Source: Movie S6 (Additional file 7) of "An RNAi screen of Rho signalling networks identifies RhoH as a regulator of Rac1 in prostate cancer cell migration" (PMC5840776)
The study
The authors use siRNAs to deplete components of Rho GTPase signalling in PC3 human prostate cancer cells and test what this does to migration. They then study one Rho family member, RhoH, in more detail.

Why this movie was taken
It is one of three matching movies of a Rac1 activity biosensor (control siRNA, siRhoH-1, siRhoH-2). This one shows a PC3 cell treated with siRhoH-2, an siRNA against RhoH, 48 h before imaging, and with the biosensor DNA 24 h before. The FRET biosensor (YPet-labelled PAK1 Rac-binding domain plus CyPet-Rac1) reports where Rac1 is active. The image is in false colour; no colour key is given, but warmer colours (yellow, red) presumably mean higher Rac1 activity and blue lower. Single panel; wide-field epifluorescence, 40x objective; cells on Matrigel-coated glass in 1% serum at 37 °C. One frame every 10 s for 10 min (61 frames). Scale bar 10 µm.

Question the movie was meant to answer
Where in the cell is Rac1 active over time, and how does this relate to movement of the cell edge?

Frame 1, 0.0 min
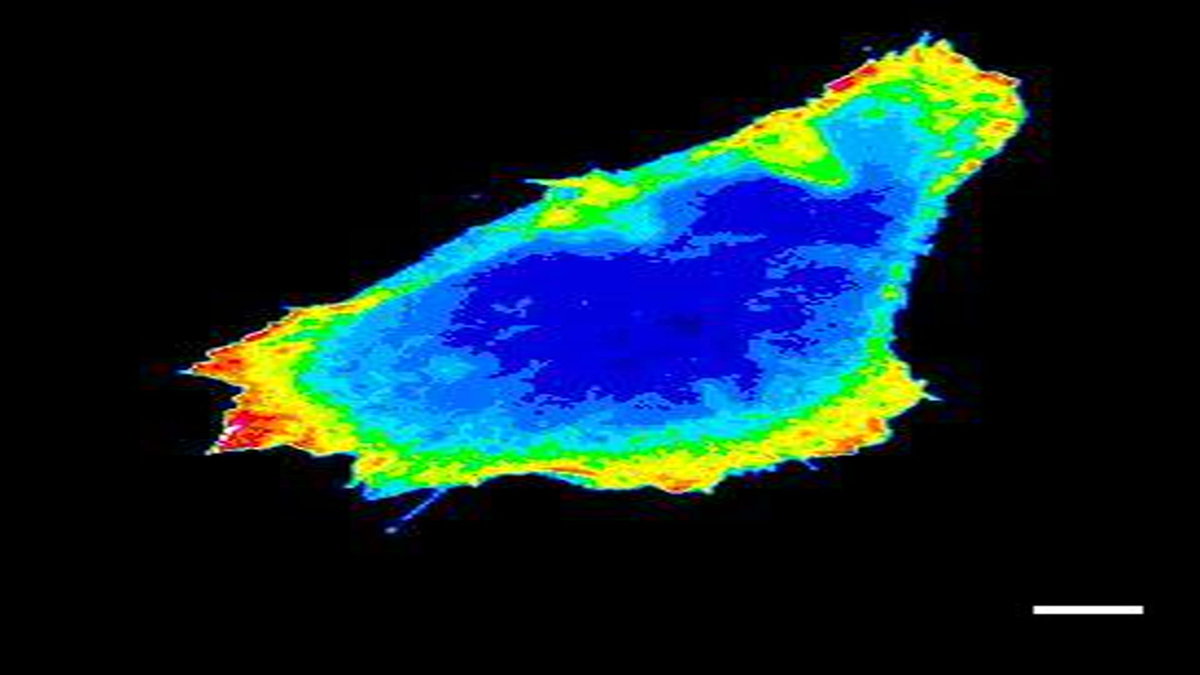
This PC3 prostate cancer cell moves by pushing its edge forward with actin, and Rac1 is one of the switches that controls this. From other cells we know that GEFs load Rac1 with GTP at the membrane, where it drives branched actin assembly through WAVE and Arp2/3; GAPs then switch it off. In the sensor, GTP-bound CyPet-Rac1 binds the PAK1 domain carrying YPet, so FRET rises where the Rac1 is active. RhoH is an atypical Rho protein that lacks the residues needed to hydrolyse GTP (PMC8072805) and is probably controlled mainly by its abundance. Depleting it tests whether it helps decide where Rac1 is active and whether the edge advances there.

At the start, the cell is spread and has Rac1 active at several fronts. Activity is highest in the pointed protrusions at one end, and also high along the broad flank and at the narrow opposite tip. It is weaker along the straighter sides, which may be under tension, and lowest in the thick central body, which probably includes the nucleus. Thin edges give noisy ratios, so the very brightest points need caution, but the band extends micrometres inward. The picture is probably stretched along its scale bar, so the cell may be less elongated than it looks and movements across that direction larger than the sizes given. One frame cannot show which of these edges is advancing.

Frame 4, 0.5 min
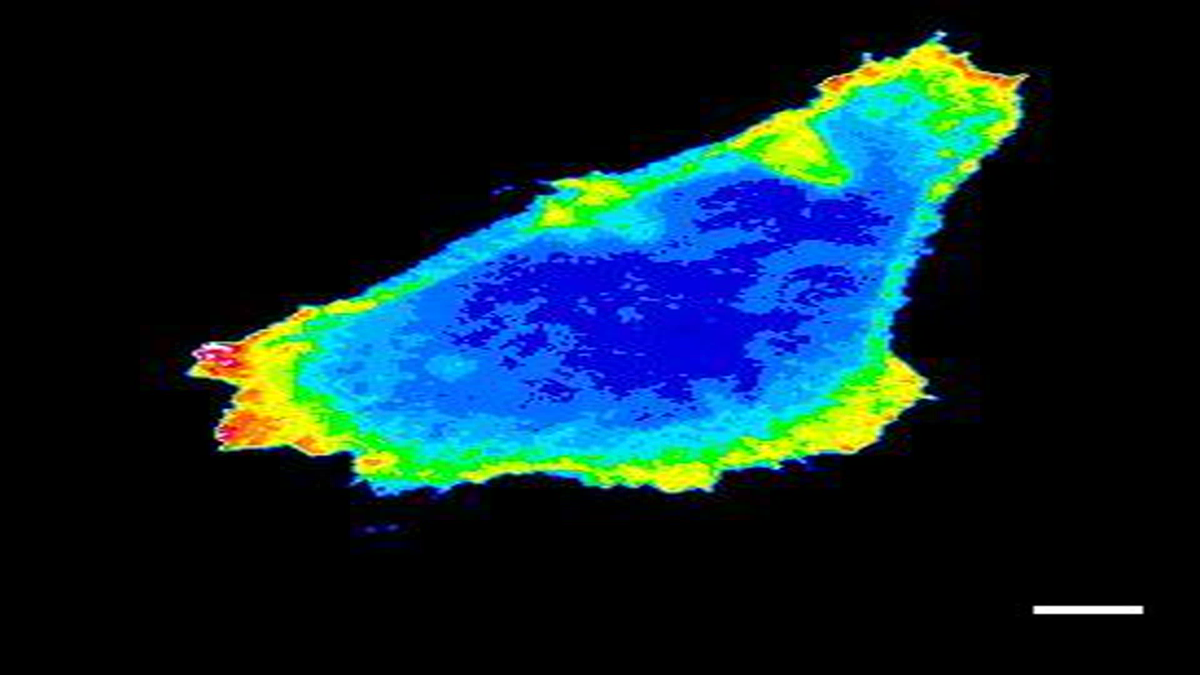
The cell is redistributing Rac1 activity among its existing fronts within tens of seconds, with little net movement of the body. In the paired protrusions, activity rises steadily in one lobe, whose outer shoulder fills out by just over a micrometre. Activity falls in its neighbour, and the tip of that lobe draws back by about half as much. This fits GEFs loading Rac1 where actin is pushing, while GAP inactivation lets the adjacent lobe stall, though 30 s is too short to say which comes first.

The broad flank also loses activity, its band thinning without the edge clearly withdrawing. However, most of the margin dims together, and the matching control and siRhoH-1 movies also open with a drop at the edge, so part of this fall is probably a sensor effect at the start of imaging, not Rac1 inactivation. The lobe that warms runs against that trend, so its rise is more likely local signalling. At the narrow end, activity persists along the outermost margin as a small point emerges at one corner.

The fine process beneath the flank fades into fragments; it probably retracted or detached, but its signal is near the detection limit.

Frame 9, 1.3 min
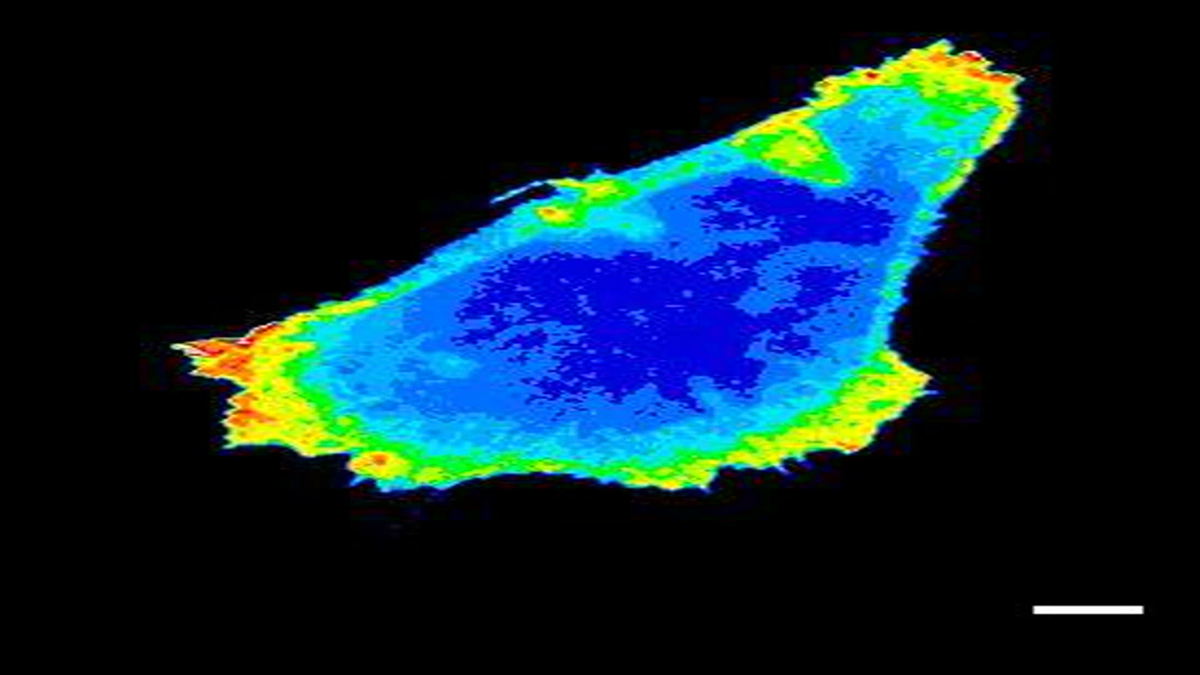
The lobe that was most active at 0.5 min now pushes its outer shoulder out into a narrow point. The shoulder gains about 2 µm from 0.5 to 1.3 min, fastest until about 0.8 min and slowing steadily to a stop. Rac1 activity is at its peak while the push is fast, until about 0.7 min, then steps down and stays lower as the point slows. Activation and advance therefore overlap here; falling Rac1 may let the push run down, as GAP inactivation would, but thin tips give noisy ratios and one event cannot set the order. The lobe's lower point also darts out by about 1 µm at 0.8 min and is gone 10 s later. The pointed shapes suggest bundled actin, not a broad lamellipodium.

The neighbouring lobe loses activity and withdraws slightly, continuing its earlier decline. Next to it, a small rounded bulge gains activity late, so Rac1 regulation remains local.

At the narrow end, activity fades on one shoulder, while a small bud with high activity fills out the outer margin from about 1.0 min, as expected if Rac1 drives branched actin there. A thin fibre beside the straighter flank becomes continuous, probably by crossing the detection limit rather than growing.

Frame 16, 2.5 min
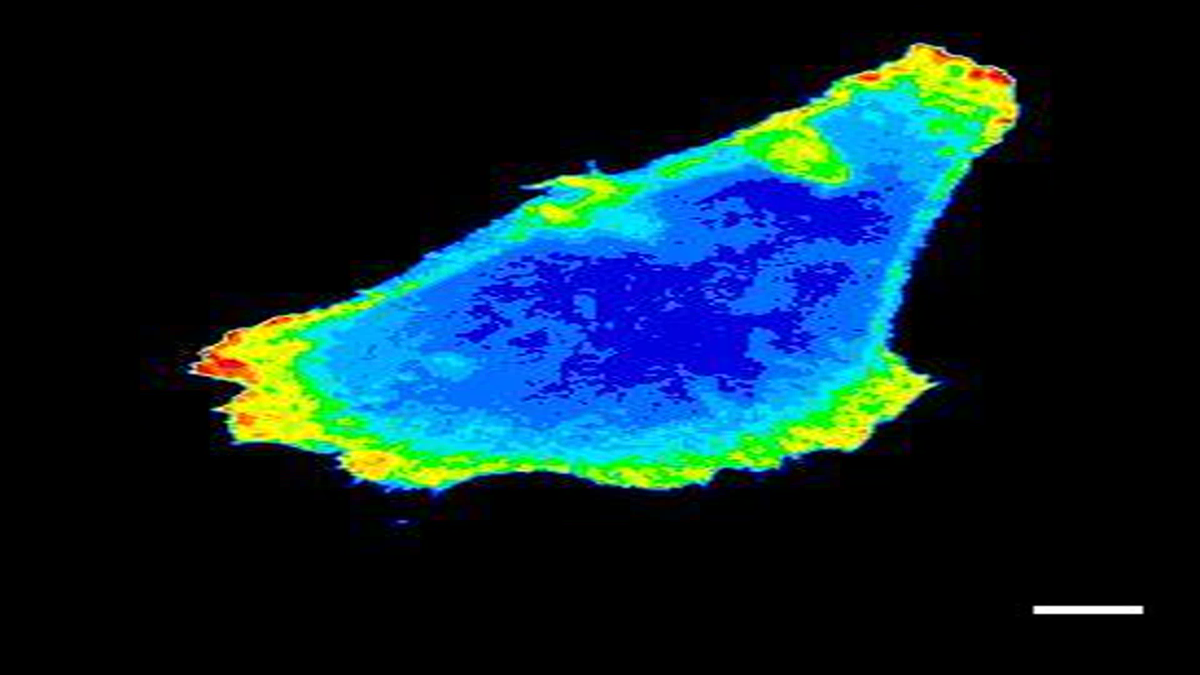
The most active lobe is pulling in its narrow point and moving its strongest Rac1 activity to the corner just below. The point holds its length until about 2.0 min, then collapses by over 2 µm within 30 s. Over 1.5-1.7 min activity recovers along the lobe's outer margin, so renewed activity did not save the point, which probably lacked adhesion to hold it. The lower corner gains less than 1 µm by 2.0 min, but its activity keeps climbing and peaks at 2.3-2.5 min, when its edge has stopped advancing. Here high Rac1 activity follows the movement and does not bring more of it. Whether GTP-Rac1 relocated or was newly loaded there, the ratio cannot say.

The rounded bulge stays active to about 2.2 min, then weakens slightly as its outer margin fills out by about 0.5 µm. That is too small a step to say that activity came first.

At the narrow end, Rac1 activity strengthens at the outer corner of the front but fades along one side, which straightens, probably under tension. The fine fibre shortens and merges with its flank, as a retraction fibre would.

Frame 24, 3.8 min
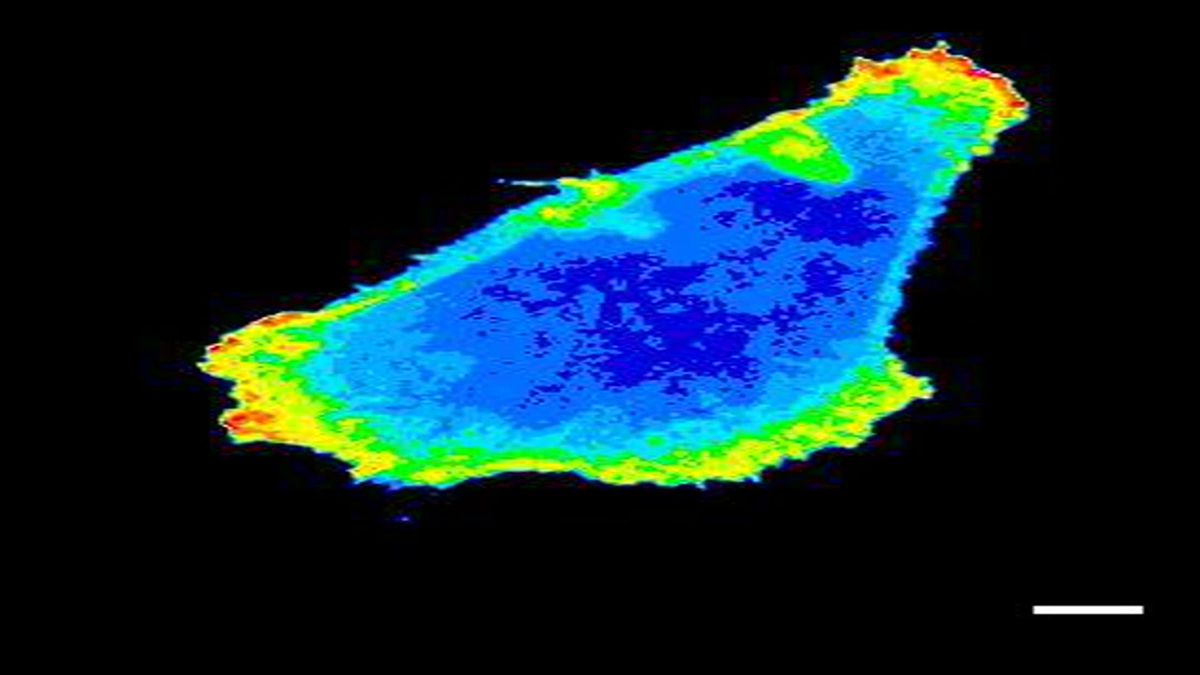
The cell is now putting Rac1 activity into advance at the narrow end, while at the paired lobes it mostly swaps activity between neighbours. At the narrow front, the patchy active spots join into a nearly continuous rim by about 3.0-3.3 min. One corner gains roughly 1 µm as this happens. The opposite shoulder advances by a similar amount from about 2.7 to 3.7 min, and its activity peaks midway, at about 3.3 min, so activation and push run together. Broad actin assembly through WAVE and Arp2/3 probably drives this, though small spikes on the margin suggest some bundling.

In the upper lobe, the tip of the hot corner jumps back by nearly 1 µm between 2.8 and 3.0 min while the corner is still highly active, and the corner cools only from 3.2 min, as the rest of the lobe tip recedes a little further. Loss of Rac1 activity therefore did not start this withdrawal; weak adhesion or contraction may have. The neighbouring lobe becomes more active late but has hardly advanced. The rounded bulge dims and flattens, losing its earlier gain.

The fine fibre lengthens by about 3 µm between 2.7 and 3.0 min, then stays put. This weakens my retraction-fibre reading; it may be a filopodium, or a faint fibre crossing the detection limit.

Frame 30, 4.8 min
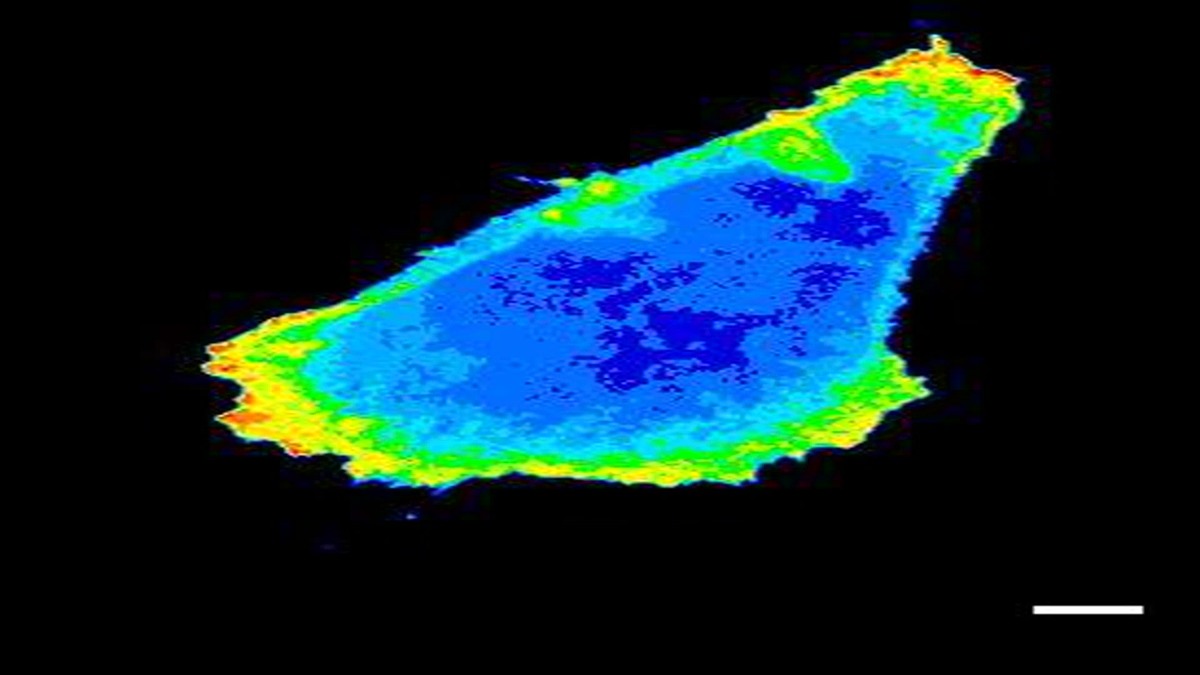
The lower of the paired lobes is now turning its late rise in Rac1 activity into protrusion. Its tip moves out by less than 1 µm as its activity climbs to a peak at about 4.0 min, then holds still as it cools, so activation and advance run together there. The underside of the lobe then fills out by about 1 µm between 4.2 and 4.8 min, next to margin that had been warming since about 3.7 min, plausibly while WAVE and Arp2/3 build actin. A fresh active spot appears on the new margin only as it moves, so the order of activity and advance is not fixed.

The upper lobe loses activity along its outer side but withdraws very little. At the narrow end, the rim breaks up and one shoulder pulls in by about 1 µm, while a small spike persists at the tip, so much of the earlier gain there was not held, perhaps for lack of lasting adhesion.

The fine fibre gradually shortens by about 2 µm, as a retracting filopodium or fading fibre would.

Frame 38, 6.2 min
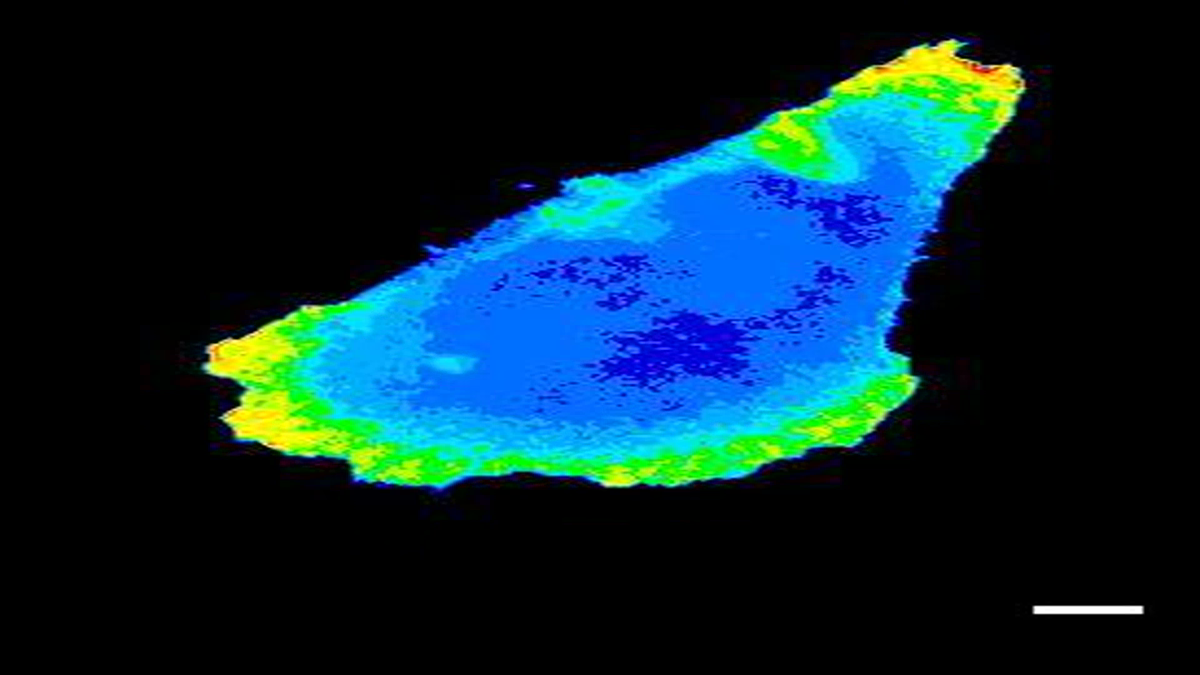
The cell mostly holds its outline while its paired lobes trade Rac1 activity again. The upper lobe's tip becomes the stronger of the two by about 5.0-5.3 min, yet gains no lasting ground; the lower lobe cools and its tip draws back by roughly 0.5 µm, although its underside goes on filling out by a similar amount until about 5.3 min. The lower lobe's earlier push is thus being rearranged more than lost. Local GTP-Rac1 is not enough for advance at the upper tip, perhaps because adhesion or actin assembly is limiting. At the narrow front, a thin process briefly extends from the spike at 5.0-5.3 min; activity then strengthens along the rim up to 6.0 min as the spike folds down or is absorbed into the edge, without clear net extension.

At 6.2 min, activity falls abruptly along most margins and beside the straighter flank while the central body reads slightly higher and its fine texture blurs. Such a cell-wide step is probably a focus or channel-alignment shift, so I would not call it Rac1 inactivation yet. The fine fibre fades and returns in place, favouring a faint fibre near the detection limit over steady retraction.

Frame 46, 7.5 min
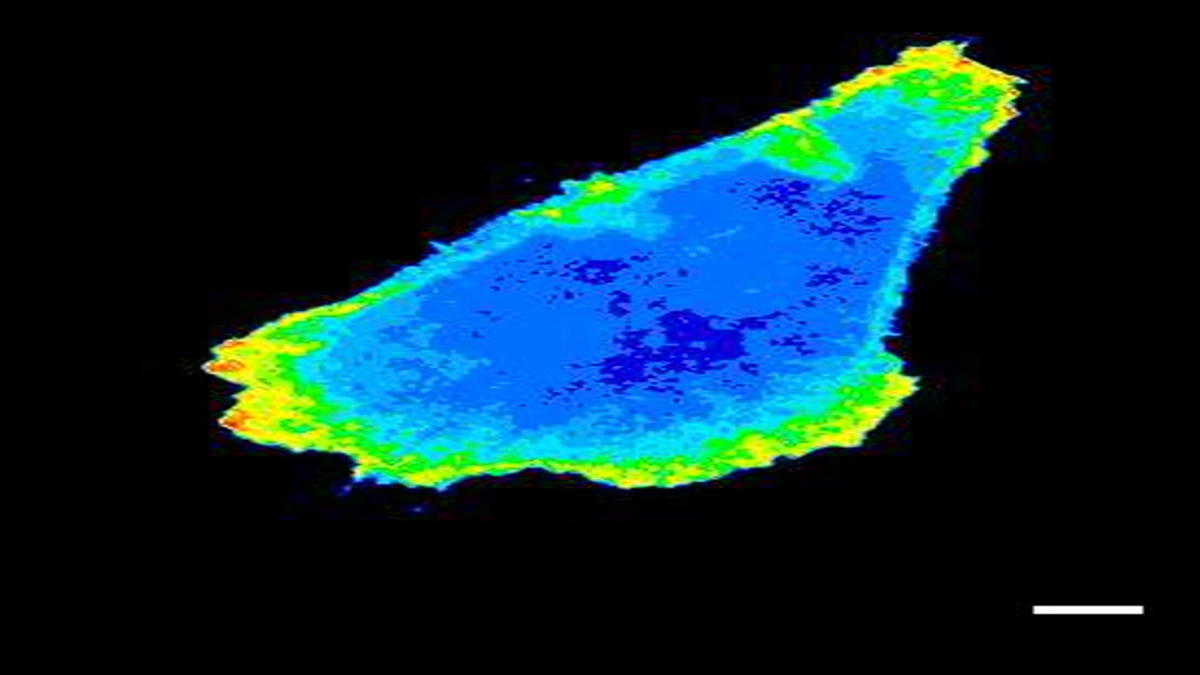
The cell regains marginal Rac1 activity at once, then concentrates it at small sites without net advance. By 6.3 min the signal returns along both straighter sides, the broad flank and the fronts together within about 10 s. This supports a focus or alignment artefact at 6.0-6.2 min rather than a pulse of Rac1 inactivation.

At the narrow front, the rim is strongly active at 6.3-6.7 min, then cools. A thin spike lengthens by roughly 2 µm by 7.0 min, holds to 7.3 min and has largely pulled back by 7.5 min. It is probably a filopodium of bundled actin that failed to anchor. The shoulder beside it cools and withdraws by up to 1 µm, again consistent with weakening support for branched actin.

The paired lobes stop trading activity: both keep strong Rac1 signals near their tips, yet neither gains ground, and the upper lobe narrows as its upper shoulder recedes. Local GTP-Rac1 therefore persists without advance, perhaps balanced by retrograde actin flow or limited by adhesion.

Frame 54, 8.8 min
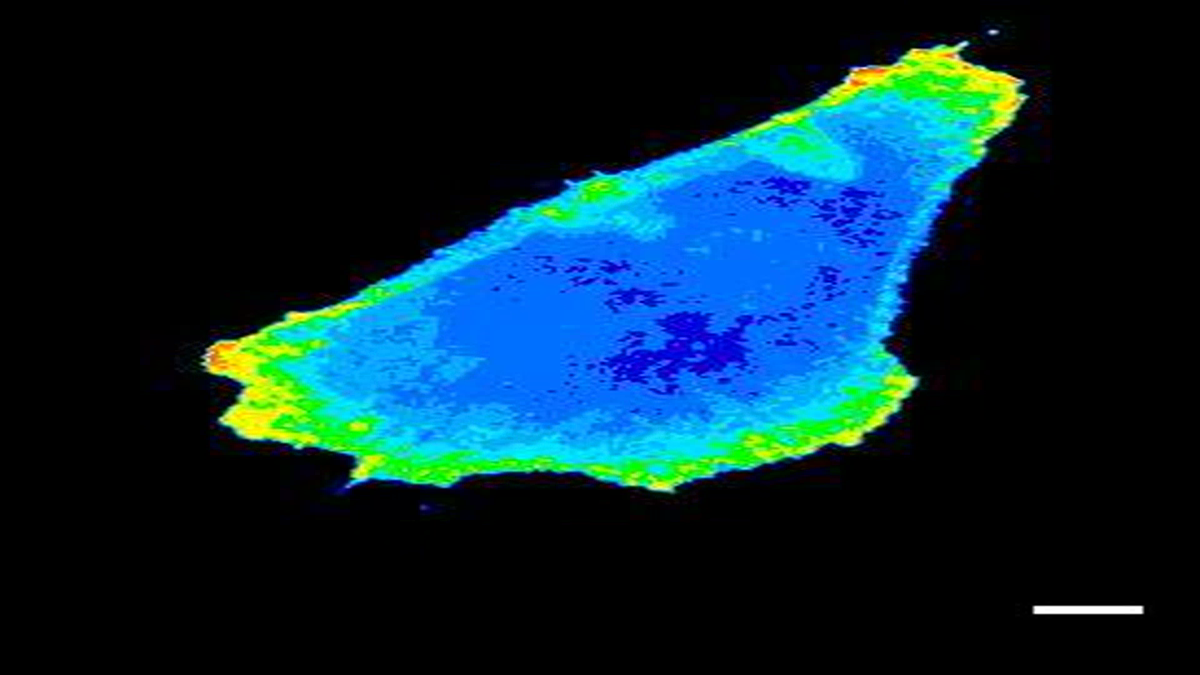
The cell now concentrates Rac1 activity at the side shoulder of its narrow front, and here activation does accompany advance. That shoulder warms by about 8.0 min, is hottest from about 8.3 min, and its margin fills out by a little under 1 µm by 8.8 min. The bump on the opposite side of this front meanwhile flattens, while the corner beside it begins to warm and edge forward. Probably GEF-driven Rac1 loading is sustaining branched actin at these sites, but whether activity or movement came first is unclear. A very thin process reappears at the tip at the end, too faint to follow.

At the paired lobes both tips cool by 8.2-8.3 min. Only the upper lobe then regains strong activity, across a blunter tip without clear net advance; the lower lobe stays weaker yet holds its edge. So the trading I said had stopped is probably intermittent.

Activity also declines along the broad flank and in the patches inside the straighter side, the larger of which fades markedly, while the flank stays in place apart from a small point and a thin process at its corner beside the lobes. Existing actin and adhesions could hold an edge as local Rac1 activity falls, though a decline this widespread could also be sensor drift.

